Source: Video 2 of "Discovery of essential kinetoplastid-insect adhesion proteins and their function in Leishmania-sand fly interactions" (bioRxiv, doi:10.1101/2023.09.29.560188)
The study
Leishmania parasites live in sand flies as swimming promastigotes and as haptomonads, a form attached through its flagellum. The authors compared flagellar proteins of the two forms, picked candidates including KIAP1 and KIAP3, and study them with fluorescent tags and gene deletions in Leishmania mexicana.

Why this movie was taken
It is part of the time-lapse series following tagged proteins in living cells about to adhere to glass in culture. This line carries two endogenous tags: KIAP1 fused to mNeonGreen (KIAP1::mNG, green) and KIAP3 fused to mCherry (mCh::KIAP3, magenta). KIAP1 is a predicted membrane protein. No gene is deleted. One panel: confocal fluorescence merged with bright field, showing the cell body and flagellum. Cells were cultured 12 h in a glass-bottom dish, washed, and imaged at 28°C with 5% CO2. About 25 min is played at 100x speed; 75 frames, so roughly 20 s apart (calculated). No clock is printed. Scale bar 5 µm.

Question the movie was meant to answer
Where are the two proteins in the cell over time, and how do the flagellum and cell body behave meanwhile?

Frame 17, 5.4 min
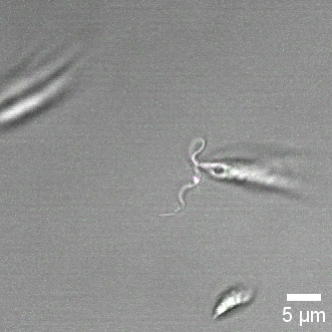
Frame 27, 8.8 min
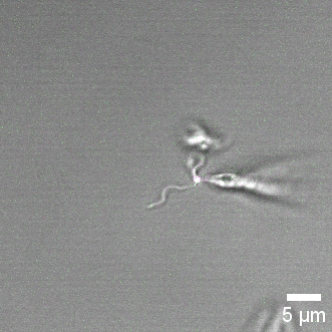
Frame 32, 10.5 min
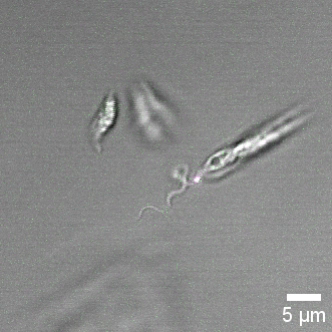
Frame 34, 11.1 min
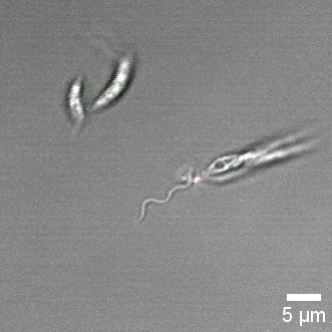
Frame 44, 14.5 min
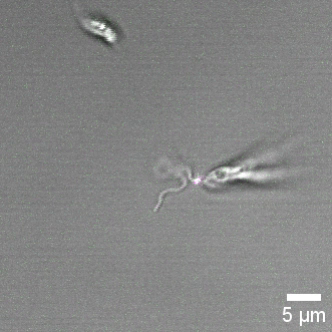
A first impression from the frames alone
Looping brings proximal flagellum to the existing contact, which then changes strand within one frame. Frames: from about 7 min both limbs of the loop converge on the spot. At 9.5 min loop stalk and tail both start there; at 9.8 min a single short strand leads from spot to loop, and the tail continues from the loop. The grip thus shifts about 10 µm along the flagellum within 20 s without moving on the glass. Inference: this is a hand-over, in which a second stretch of flagellum adheres at the same site before the first lets go, and so differs from the slow creep before it. A cell lies against the contact at 8.4 min and another crosses it at 9.5 min, so release may have been mechanical. Looping could be a quick route to the base or an accident of a beating flagellum pinned near its tip.

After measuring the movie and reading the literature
Parasite's anchor skips a loop of its flagellum
In one filmed Leishmania cell pinned to glass by a spot near its flagellum tip, a flagellar loop was drawn onto the spot, after which a stretch about 10 µm nearer the cell body held it, while the spot itself hardly moved.

The decisive test cannot be run: no z-stack or clean separate channels exist for the minutes when two strands lie on the contact, so a double grip is inferred. The account rests on one cell; none of the other three movies shows the event, and only this one films a loop reaching its contact.

When Leishmania settles, a patch of flagellum sticks to the surface and the cell body must then travel to it. Here the patch, marked by KIAP3, starts about 5 µm from the tip. The reader proposed that the cell looped its flagellum and changed strands at the patch.

The change of strand is seen. A loop closes beside the cell by 1.4 min and persists. Until frame 20 the patch lies on the tip side of the loop; from frame 30 it lies between cell and loop. In frames 21-29 the loop's crossing sits on the patch to within 0.5 µm, while the patch moves about 0.2 µm.

Contour lengths argue against simple sliding. The free tail grows from 4.9 to 7.5 µm over 13 frames, then stays near 7.8 µm until frame 29. Afterwards the path from patch to tip is 17-20 µm, because it now includes the loop. The loop was not untouched: it lost about 2 µm between frames 29 and 30, so some slip or opening of its stalk took part. About 8 µm was still bypassed whole.

The timing is weaker than claimed. In one frame the crossing leaves the patch; the grip itself could have changed at any time in about 3.4 min. The link looks thin just afterwards, so a tether that later re-adhered is possible. A cell crosses the contact at frame 29 and may have pulled the strand free; cause is untested.

Most of the setting is known. The same group's eLife paper reports sliding attachment and a loop in 7 of 10 attaching cells that brings the body to the contact. The source paper prints this cell before and after the change but describes only a fixed point and a moving cell; its 12 and 15 min panels look exchanged. Its knockout stills show loops without KIAP1 or KIAP3. Video 3 loops but ends too soon; in Video 1 a cell arrives without a resolved closed loop, so looping is optional.

What remains new is small: in one cell, a loop let the contact skip a length of flagellum. Rapid z-stacks with an axonemal marker in many looping cells would show whether this is usual.

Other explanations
1) Contact slid round the loop (about 10%). It predicts a lengthening tail and a vanishing loop. Tail flat to frame 29; loop still 8.1 µm at frame 30. For: loop lost about 2 µm. Could explain a minor part.
2) Strands only crossed above the spot and one was ever attached (about 5%). Against: frames 13-20 and 30 onward show different strands on the spot with the crossing 0.9-4 µm away.
3) Old loop opened, new loop formed in the tail (about 4%). Tail was about 8 µm at frame 29, too short for a loop plus an 8 µm tail.
4) Distal strand let go first and the cell hung on a KIAP patch or membrane tether, the proximal strand adhering afterwards (about 11%). For: thin link at frames 30-31. It still ends with a change of strand, but without overlapping grips.
Origin of the loop (twist, slack, active bending): untested.

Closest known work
Nearest: PMC10195081 (eLife 2023, same group; stage description read). The attachment region "appeared to slide along the length of the flagellum"; 7 of 10 attaching cells formed a loop "ensuring that the cell body was in close proximity to the point of adhesion"; membranes later fuse in the looped area; early adhesion is reversible. Same: loop, fixed contact, cell brought to it. New here: the contact ends on the cell side of an intact loop, with contour lengths; 1 cell. Its movies were not available to check. 
PMC11322530 (Nat Commun version of the source; passages opened): fixed point, no loop passage found. 
PMC13416946 (PNAS 2026; passages opened): initial and later stable adhesion points for KIAP4, no flagellar loop found. 
PMC11520290 (Crithidia; passages opened): adhesion begins near the flagellar base. 
PMC3679542 (Chlamydomonas gliding; only abstract opening in the search list; not opened).

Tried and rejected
KIAP1 or KIAP3 signal on each limb: merged, compressed colour too noisy. Spot intensity as a marker of release: SD is 17-52% of the mean within groups, and the low value at frame 29 coincides with a passing cell. A bright bead as a landmark on the flagellum: bead-to-tip 7.9-8.9 µm early, 6.9-8.3 late, but not traceable through frames 21-37, so a bead snagging the slide is only a lead. "Loop length unchanged" was my first reading; the jitter test rejected it: about 2 µm was lost at frames 29-30. Whole-field spot detection misassigned frames 61 and 63, so it was confined to a window. Whether the close-packed limbs of the stalk stick to each other cannot be told.

